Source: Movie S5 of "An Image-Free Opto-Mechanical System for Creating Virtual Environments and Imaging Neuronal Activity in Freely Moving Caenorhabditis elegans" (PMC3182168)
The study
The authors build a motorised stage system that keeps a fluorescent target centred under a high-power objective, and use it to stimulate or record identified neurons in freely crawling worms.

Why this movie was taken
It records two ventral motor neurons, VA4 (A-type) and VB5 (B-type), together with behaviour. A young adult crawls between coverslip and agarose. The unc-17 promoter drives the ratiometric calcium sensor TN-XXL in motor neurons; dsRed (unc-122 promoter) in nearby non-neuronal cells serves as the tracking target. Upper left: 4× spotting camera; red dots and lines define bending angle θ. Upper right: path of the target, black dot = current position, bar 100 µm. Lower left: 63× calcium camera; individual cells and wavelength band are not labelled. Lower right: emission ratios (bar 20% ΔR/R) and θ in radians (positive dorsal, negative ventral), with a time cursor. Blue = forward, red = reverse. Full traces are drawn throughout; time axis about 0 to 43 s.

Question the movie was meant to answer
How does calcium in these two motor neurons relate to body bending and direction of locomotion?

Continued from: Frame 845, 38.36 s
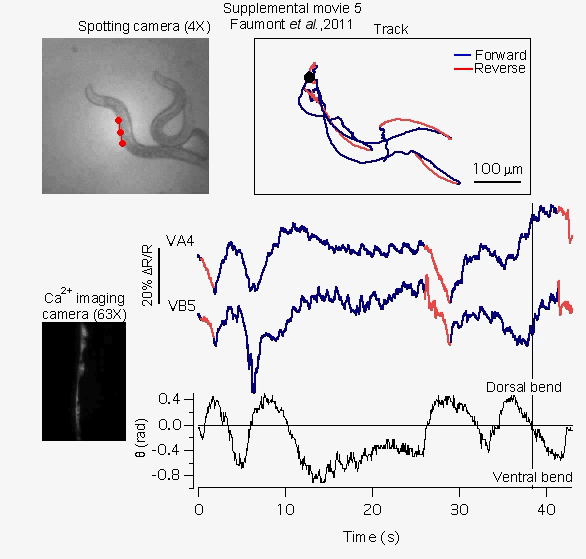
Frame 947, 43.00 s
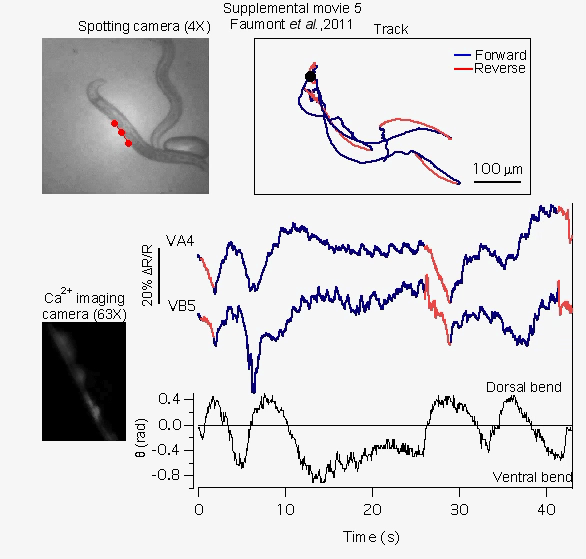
The worm finishes its ventral swing, then reverses, and the two calcium signals drop at different times. Over about 30 µm of slow forward travel, θ falls from zero to −0.5 rad. VA4 gains about 4% ΔR/R, reaching its highest level of the recording by about 39.5 s and holding it; VB5 climbs about 12%, and the head curls dorsally.

Reversal is scored from about 41.3 s, but the worm first backs only some 10 µm, pauses, and moves a further 20 µm after 42.5 s. VB5 spikes, dips, and by 42 s settles only 2 to 3% below its pre-spike level while the segment is still ventrally bent. That could hint that loss of forward drive lowers VB5 calcium, but the change is no larger than the trace's fluctuations, and the front cell bodies blur abruptly just as the spike ends. The spike recalls the one near 26 s, which also came with a sudden backward movement. VA4 stays near its peak until the bend collapses around 42.2 s, then loses about 10%, nearly all after 42.5 s, as the worm moves back and the cord blurs.

All three reversals end with less VA4 calcium, though here optical change may account for part of it. A-type neurons may still drive backing, because no ventral swing during sustained reversal was sampled. Bend phase, direction and cell-specific timing probably all shape these signals.

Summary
VA4 and VB5 excite ventral body-wall muscle; TN-XXL reports their calcium as the worm crawls. From 0 to 2 s the worm reverses, the tracked segment bends dorsally and both cells lose calcium. Forward crawling follows: both rise into a ventral bend (2–5 s), fall as the segment swings dorsally (to about 6.5 s), then recover before the next ventral bend, VA4 largely ahead of VB5's later climb. That bend deepens to about 14 s, and the worm nearly stalls until 26 s. The head keeps moving while the segment stays ventrally bent and both cells keep raised calcium. A reversal (26–29 s) brings a dorsal bend and lowers both. Forward crawling then restores both, through a shallow ventral bend (33 s), a dorsal bend (36 s) and another ventral swing. A final reversal starts near 41.3 s, with a small VB5 loss and then a VA4 drop after 42.5 s, both blurred by motion. Probably rhythmic drive, feedback and direction commands combine to set each cell's excitation.

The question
The movie answers partly. Calcium in both cells tends to be higher around ventral bends and lower in dorsal ones, even when direction stays forward (4–6.4 s; 32–39 s). The link is firmer for VB5 (correlation with θ about −0.65, roughly in phase) than for VA4 (about −0.45, strengthening to −0.6 if VA4 is taken to lead the bend by 1 to 1.5 s). VA4 often rises while the segment is still dorsal (9.18 s) and stays level as the held bend halves (15.7–21.18 s). VA4 gives no sign of being reverse-on: it falls in all three reversals and peaks during forward travel (39.5 s). That is notable because AVA gap junctions are reported to damp A-type neurons when the worm is not reversing (PMC5780044). VB5 is high in forward travel and falls in reversal, but so does VA4, so a forward-specific role is not shown.

Two limits matter. Sustained backing was sampled only with dorsal bends, so direction and phase remain confounded. The deepest joint troughs (2, 6.4 and 29 s) also fall when the dorsally bent cord dims to about half, so part of the two cells' shared fall may be optical. With dim frames left out, VB5 still follows bend (about −0.7), VA4 only weakly (−0.3), and the two cells hardly covary. This is one animal.

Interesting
1. VA4 recovers before VB5 in two forward dorsal phases (7–10 s, 35–38 s), but not after the 29 s reversal. VB5's doubtful early rebound near 6.5 s and brightening of the cord near 35.2 s complicate both. Differently timed inputs could explain the lead. Confidence is moderate; record many cycles with a faster sensor, then silence AVA or AVB.

2. Ventral motor tone persists during the stall while the head bends alone, and VB5 rises by about 24 s alongside ventral bending ahead. The wave may fail to propagate, perhaps because forward- and reverse-driving motor neurons compete, as proposed for kinker mutants (PMC5780044), with anterior stretch feedback sustaining VB5. A second worm beside the posterior body from 17 s may prolong the stall but did not start it. Confidence is moderate for uncoupling, low for feedback; bend anterior segments in a microfluidic channel while imaging VB5.

3. VB5 spikes near 26 and 41.3 s, as the two reversals whose onset was recorded begin. Each coincides with a sudden backward movement and blurring of the cells, so motion artifact is the likelier reading, though a brief burst at the command switch is possible. Confidence is low; trigger reversals optogenetically, comparing TN-XXL with a calcium-insensitive fluorophore pair.

